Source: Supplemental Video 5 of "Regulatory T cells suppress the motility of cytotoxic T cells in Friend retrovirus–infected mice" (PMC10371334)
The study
The authors use intravital 2-photon microscopy in the tibial bone marrow of living, anaesthetised mice infected with Friend virus (FV). They follow virus-specific cytotoxic T cells (CTLs) at 8, 10 and 14 days after infection, with or without regulatory T cells.

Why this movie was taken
It looks at CTLs and target cells together, 10 days after infection, without depletion of regulatory T cells. Red: transferred FV-specific CTLs expressing tdTomato; the mouse's own CTLs are not labelled. Green: CFSE-stained B cells loaded with an FV peptide (targets), injected shortly before surgery and imaging. Blue: B cells without peptide (controls). Software draws a green surround on a CTL within 3 µm of a target, and a yellow track for as long as contact lasts. Z-stacks were taken every minute or faster. The movie opens with a text card, includes zoomed views and changes playback speed. Clock in frame, apparently min:s; scale bar 20 µm in the zoomed view.

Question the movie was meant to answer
How do CTLs and target cells interact over time, and does either cell type change?

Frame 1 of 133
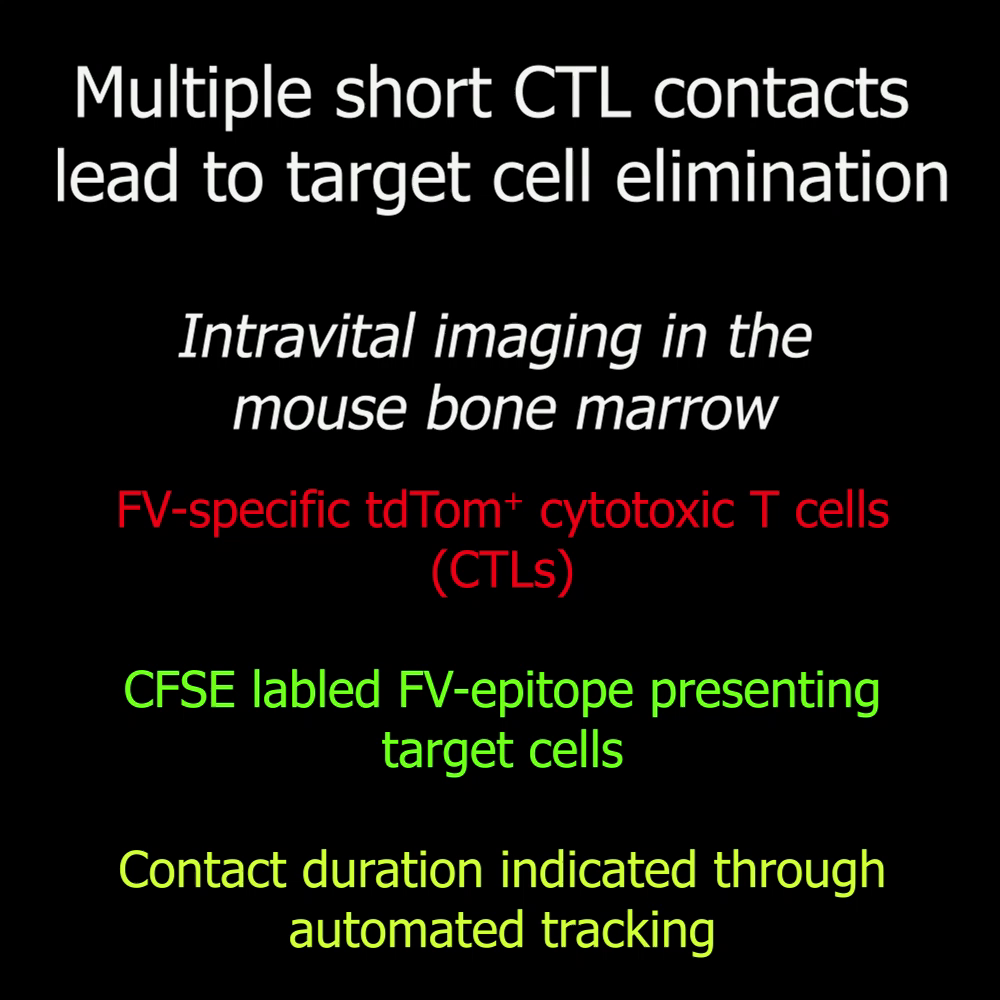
The system is a killing encounter inside the bone marrow of a living mouse ten days into Friend virus infection. CD8 T cells that recognise a viral peptide have by then expanded into effector CTLs that patrol the marrow. The transferred ones carry tdTomato, while the host's own CTLs work unseen beside them. The targets are B cells displaying the FV peptide on MHC class I, and peptide-free B cells control for chance encounters. CFSE binds proteins throughout the cell, so its loss or scattering could report membrane damage or fragmentation, although a target moving out of the imaged volume would also vanish.

From other work, a CTL whose receptor engages peptide–MHC can slow, form a synapse and release perforin and granzymes, triggering apoptosis over minutes to hours. How many hits are needed depends on the target: B lymphoma cells are described as dying in a yes/no fashion, whereas solid tumour cells often succumb only when sublethal hits from serial CTLs add up (PMC8410835). Regulatory T cells, left in place here, may restrain CTL function.

No cell is visible yet. The opening card states the authors' conclusion, that multiple short contacts eliminate targets, which the coming frames must support. The software's contacts mean proximity within 3 µm, so they cannot by themselves show synapse formation or granule release.

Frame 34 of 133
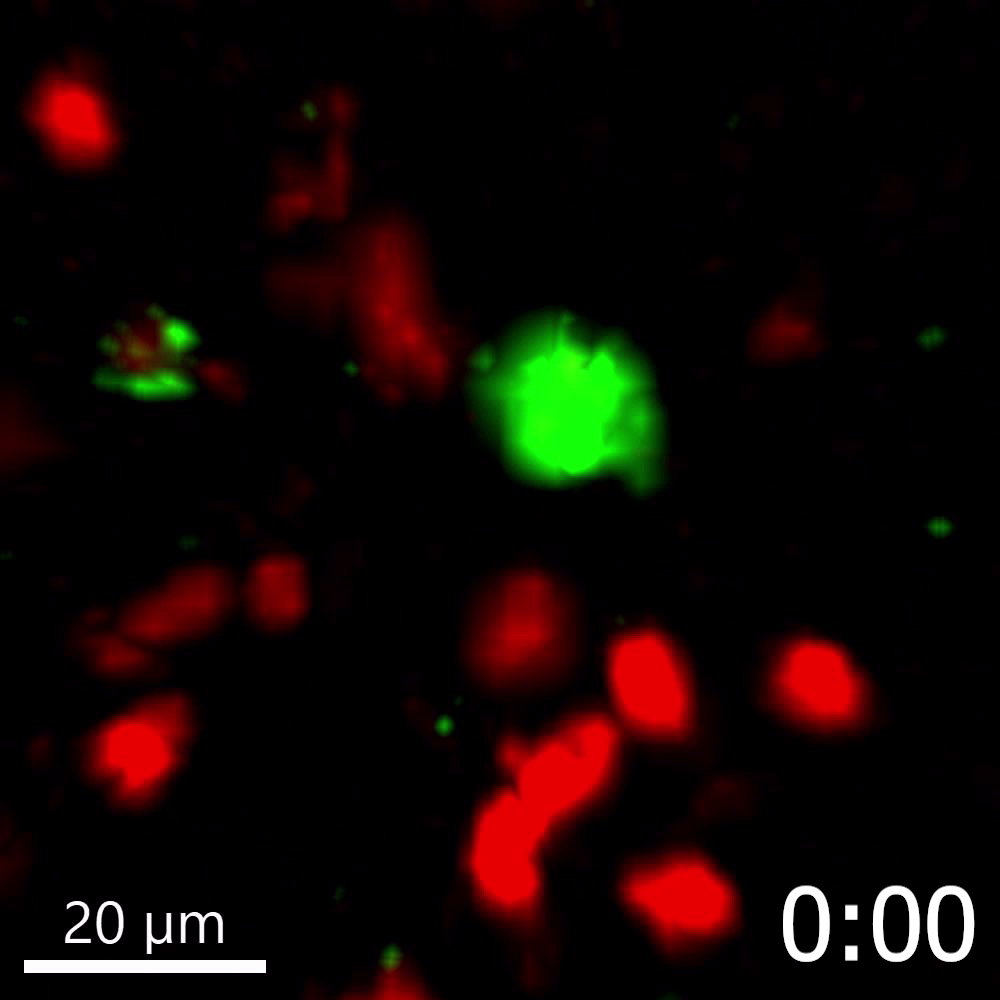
The target B cell starts this sequence still holding its CFSE, so its membrane is probably intact at 0:00. Its strong, continuous signal, with one small lobe at its edge, is the baseline for judging later damage. It looks large for a B cell, perhaps because the bright signal spreads or two cells overlap.

About a dozen tdTomato CTLs share this small patch of marrow, so repeated encounters with one target are plausible. Some CTLs are compact and others stretched, as migrating T cells often are, but a single time point cannot show movement. An elongated, dim CTL lies almost against the target, yet no contact is marked; the two may be separated in depth.

Away from the target, broken CFSE patches surround a faint tdTomato-channel signal. They could be remains of a target killed earlier and held by a phagocyte or CTL, but that death was not seen, and autofluorescence is possible.

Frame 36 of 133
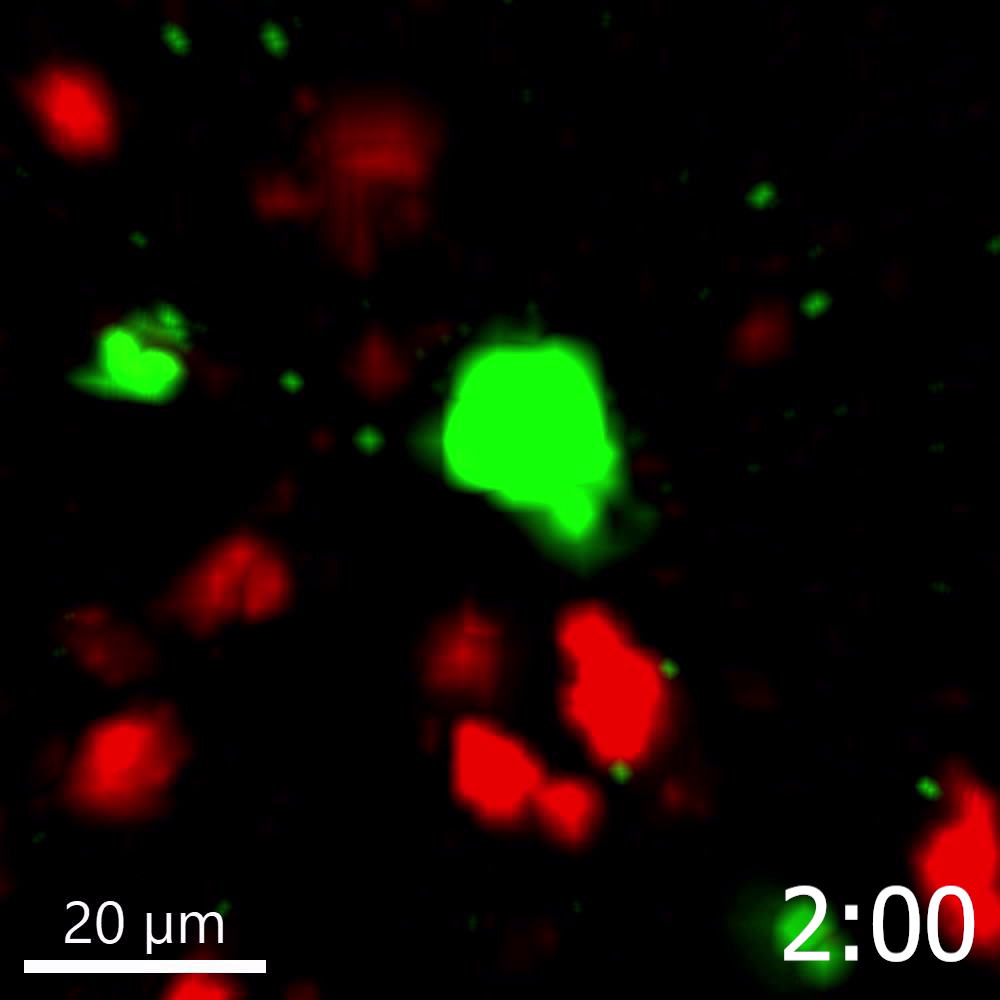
The CTLs are patrolling, and none has yet stopped on the target. The dim CTL that lay beside the target has drawn away within two minutes, so that close pass did not become a lasting contact. Another CTL appears to travel away at roughly 8–10 µm per minute, a plausible T cell pace, though one-minute sampling leaves its identity uncertain.

The target itself brightens and widens: its total CFSE signal rises by about half from 0:00 to 2:00, while a distant CTL keeps its tdTomato level. A cell cannot gain CFSE, so the B cell is probably coming further into the imaged depth, an early warning that signal here follows position as well as dye content. A lobe lengthens toward the CTL group as one of those CTLs rounds up or overlaps a neighbour. Their gap narrows from over 10 µm to about 3 µm, but no contact is marked. The lobe is probably a motile B cell's protrusion, though an adjoining second cell or an early bleb cannot be excluded. There is no sign of lethal membrane damage.

The separate broken CFSE patches became brighter and more compact, which weakens my idea of inert remains: a living cell changing depth could look like this.

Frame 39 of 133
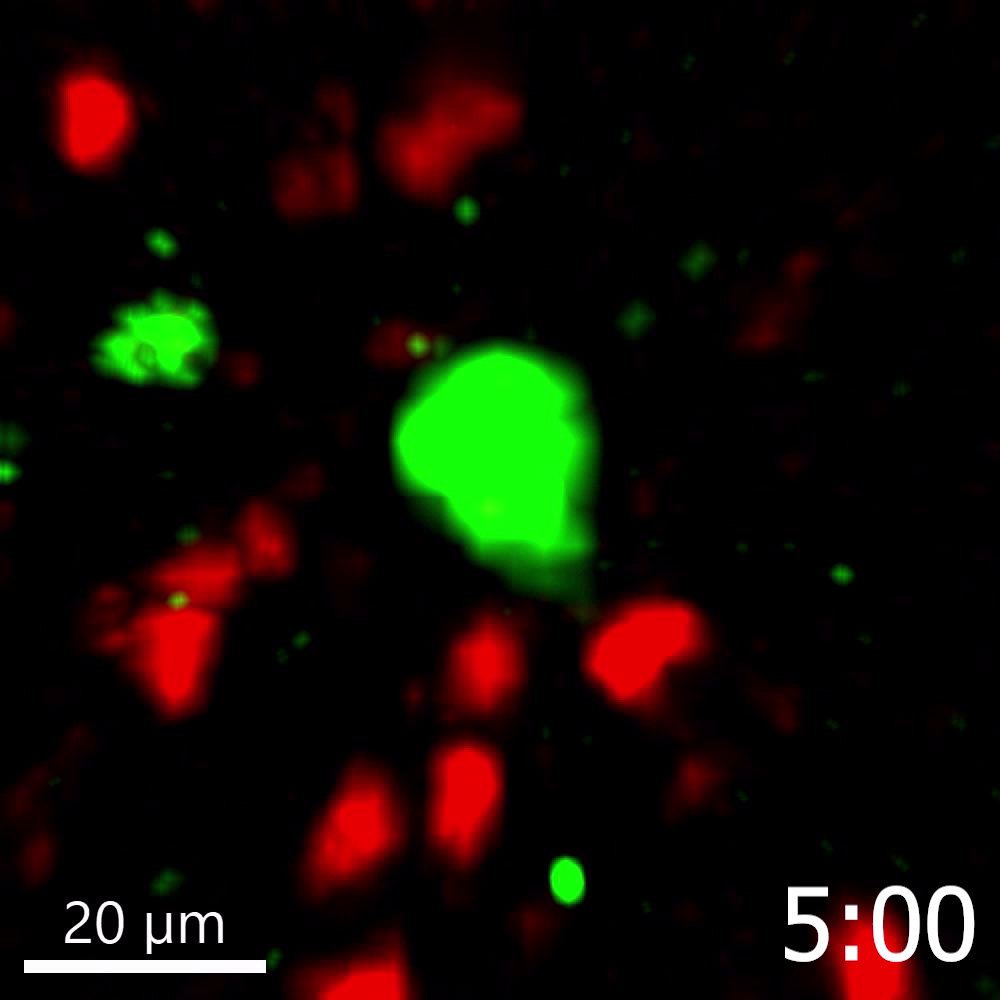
Two CTLs now linger beside the target while others move past, which could be early antigen recognition or simply confinement in the crowded marrow. The brighter one stays within a few micrometres of the same place for three minutes, repeatedly changing shape, so it is still probing or crawling in place. The dimmer one meets or overlaps the target's weak CFSE lobe at 3:00–4:00, then a narrow gap reopens by 5:00. That fits a brief touch, but the cells could lie at different depths. No contact is marked, though the overlay may not be active in this sequence.

The target drifts only about 1 µm per minute and tapers toward these CTLs. Its CFSE signal has levelled off at nearly twice its 0:00 value, as if the whole cell is now in the imaged depth. At about 18 µm across it is much larger than the CTLs, so an enlarged B cell, two joined cells or a phagocyte with CFSE-labelled material are all possible. Any touch has caused no visible leakage, and the lobe still looks more like a protrusion than a detaching bleb.

The separate CFSE patches break up again and then turn granular, so their compaction at 2:00 was no trend and should not count against cell remains.

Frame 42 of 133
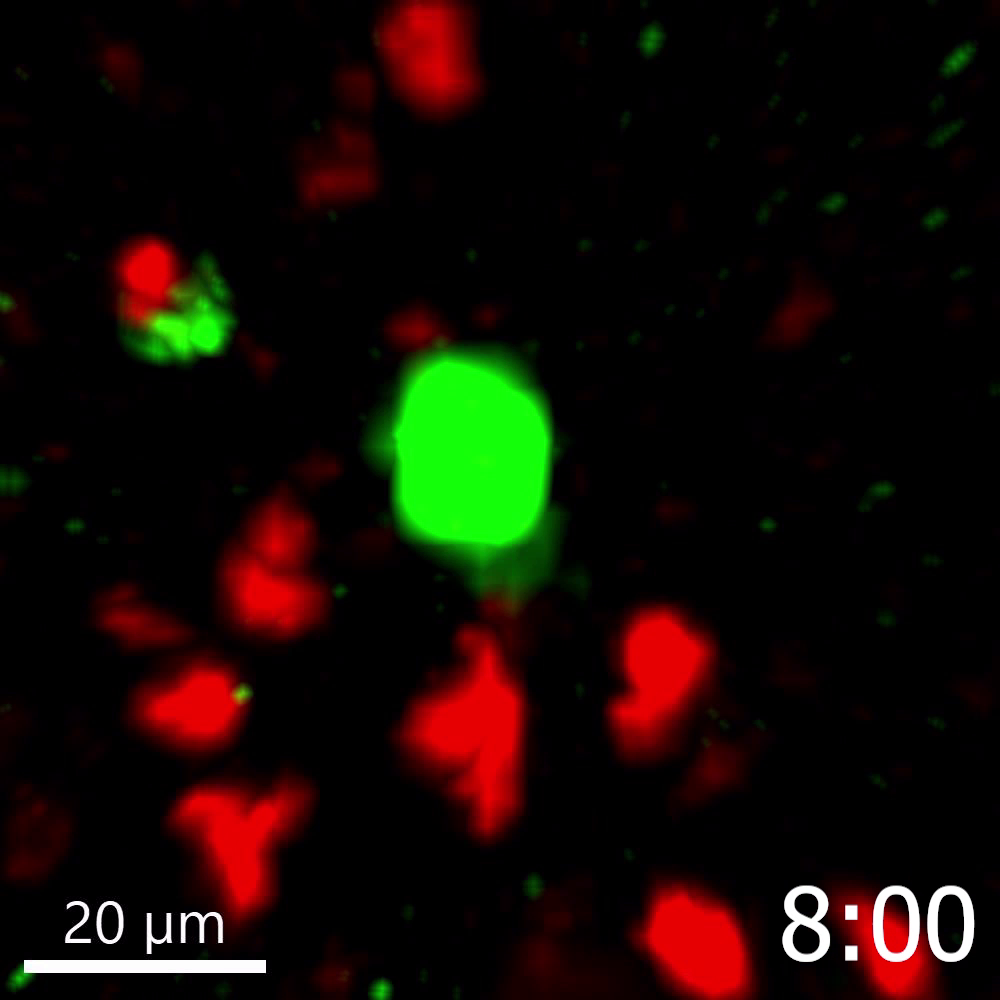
A patrolling CTL has found the separate granular CFSE body and stopped there. It covers about 10 µm between 5:00 and 6:00, then about half that to reach the body, and barely moves by 8:00 as the two overlap. This switch from migration to arrest fits a peptide–MHC stop signal, but also a chance pause or different depths. The body was already broken up before the CTL arrived, so its patchiness cannot be blamed on this encounter. Its weaker signal at 8:00 is within its earlier fluctuations.

At the main target, the brighter lingering CTL comes close to the dim lobe at 6:00, then is left several micrometres away, largely as the lobe shifts. The dimmer CTL is joined by a second, and a faint tdTomato process reaches toward the lobe from 6:00 to 8:00, suggesting continued probing. The target changes shape but keeps its strong CFSE, so there is still no sign of lethal leakage.

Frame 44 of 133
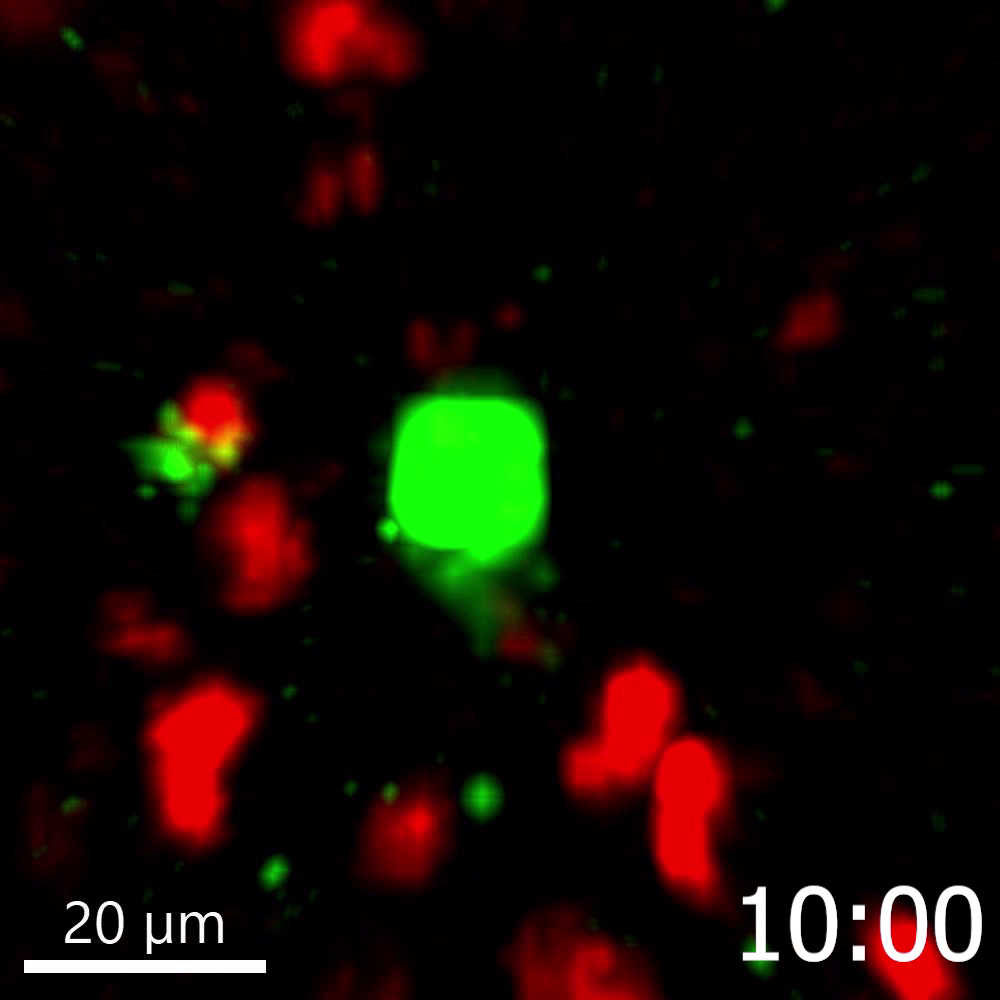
The CTL on the granular CFSE body is no longer simply stopped there: the two now travel through the marrow as a pair. They cover roughly 11–13 µm between 8:00 and 10:00 while the main target shifts only about 2 µm, so tissue drift cannot explain it. This corrects my arrest reading: the CTL paused for about a minute but stayed with its partner. Their joint movement makes a chance overlap in depth less likely and suggests attachment, with the CTL hauling debris, a damaged but motile B cell moving with its attached CTL, or a phagocyte carrying the CFSE. The body stays fragmented, but this does not establish killing.

At the main target, the two CTLs below the lobe separate or move off, yet the faint tdTomato signal remains at its tip. That signal therefore probably belongs to another cell or a fragment. The target's bright body shortens while its dim lobe lengthens, consistent with motile reshaping or early blebbing. CFSE remains strong, so gross leakage is not evident.

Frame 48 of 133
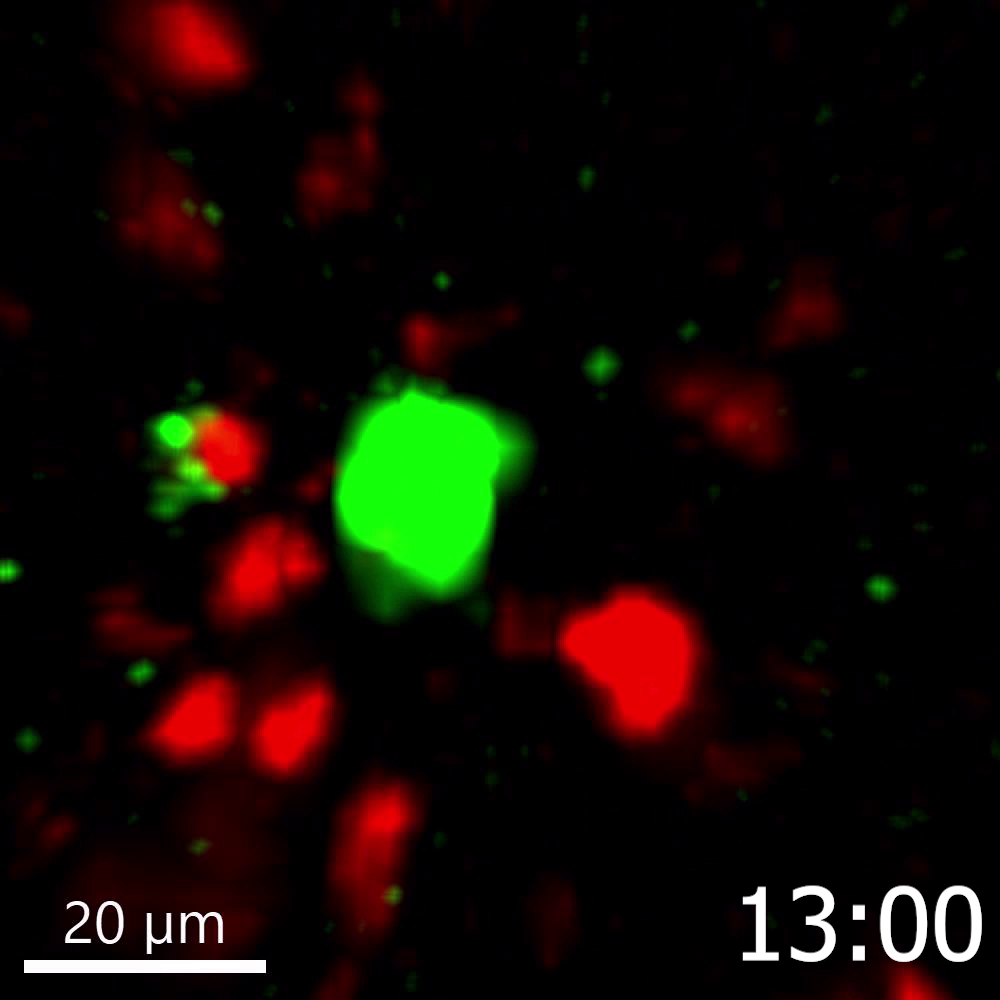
The CTL and the granular CFSE body have stopped travelling but stay together, so their association now spans at least five minutes. Their joint displacement was not sustained, yet they swap sides from minute to minute, with the CTL apparently crawling around its partner. This fits a mobile contact or handling of debris better than one fixed synapse. The body keeps its bright fragments, so these minutes show neither clear CFSE loss nor killing.

The main target draws in the long lobe seen at 10:00–12:00 and by 13:00 has a short bulge elsewhere, which favours reversible protrusions over a steadily detaching bleb, although depth changes could contribute. The faint tdTomato signal overlaps the lobe at 11:00–12:00, then a narrow gap opens, as in another brief touch. Two bright CTLs merge in outline and come within about 8 µm, while the target's own shift brings it to within 1–2 µm of another CTL. Its CFSE remains strong, with no sign of gross leakage.

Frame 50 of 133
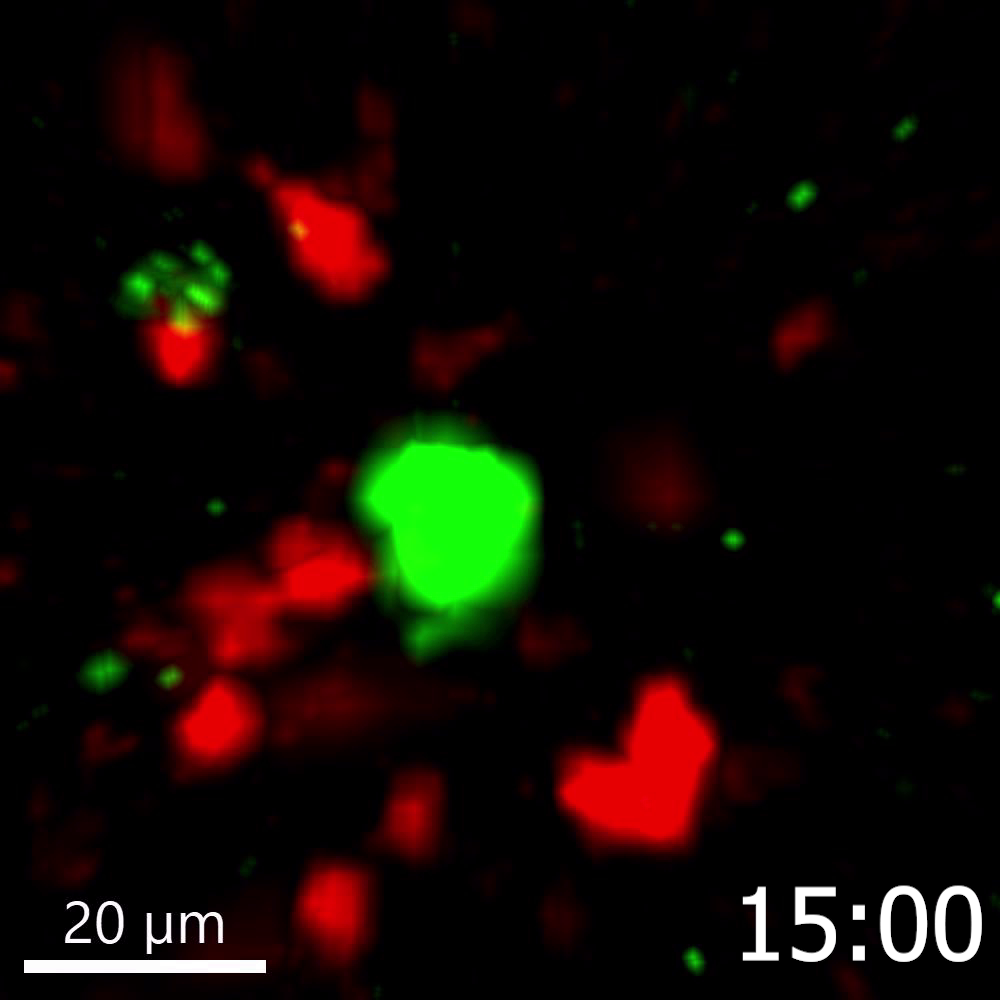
A CTL now reaches the main target and is still there a minute later. The one 1–2 µm away at 13:00 meets the lower flank by 14:00 and still abuts it at 15:00, with a second CTL strung out behind. This is the closest candidate yet for a real contact, though depth is unresolved and no contact is marked. The B cell's earlier bulge is gone, a dim lobe re-forms nearby, and its CFSE stays strong, so about a minute of apposition causes no visible leakage.

Other CTLs respond differently. The two bright ones separate in outline, then overlap again, and withdraw to over 10 µm without touching the target. Another probably speeds up from about 5 to 15 µm per minute as it approaches.

The CTL with the granular CFSE body is travelling again, and the body leads by about 13 µm with the CTL behind. In lymph nodes, motile B cells can tow attached helper T cells this way, so I now favour a motile CFSE-bearing cell, damaged B cell or phagocyte, over hauled debris.

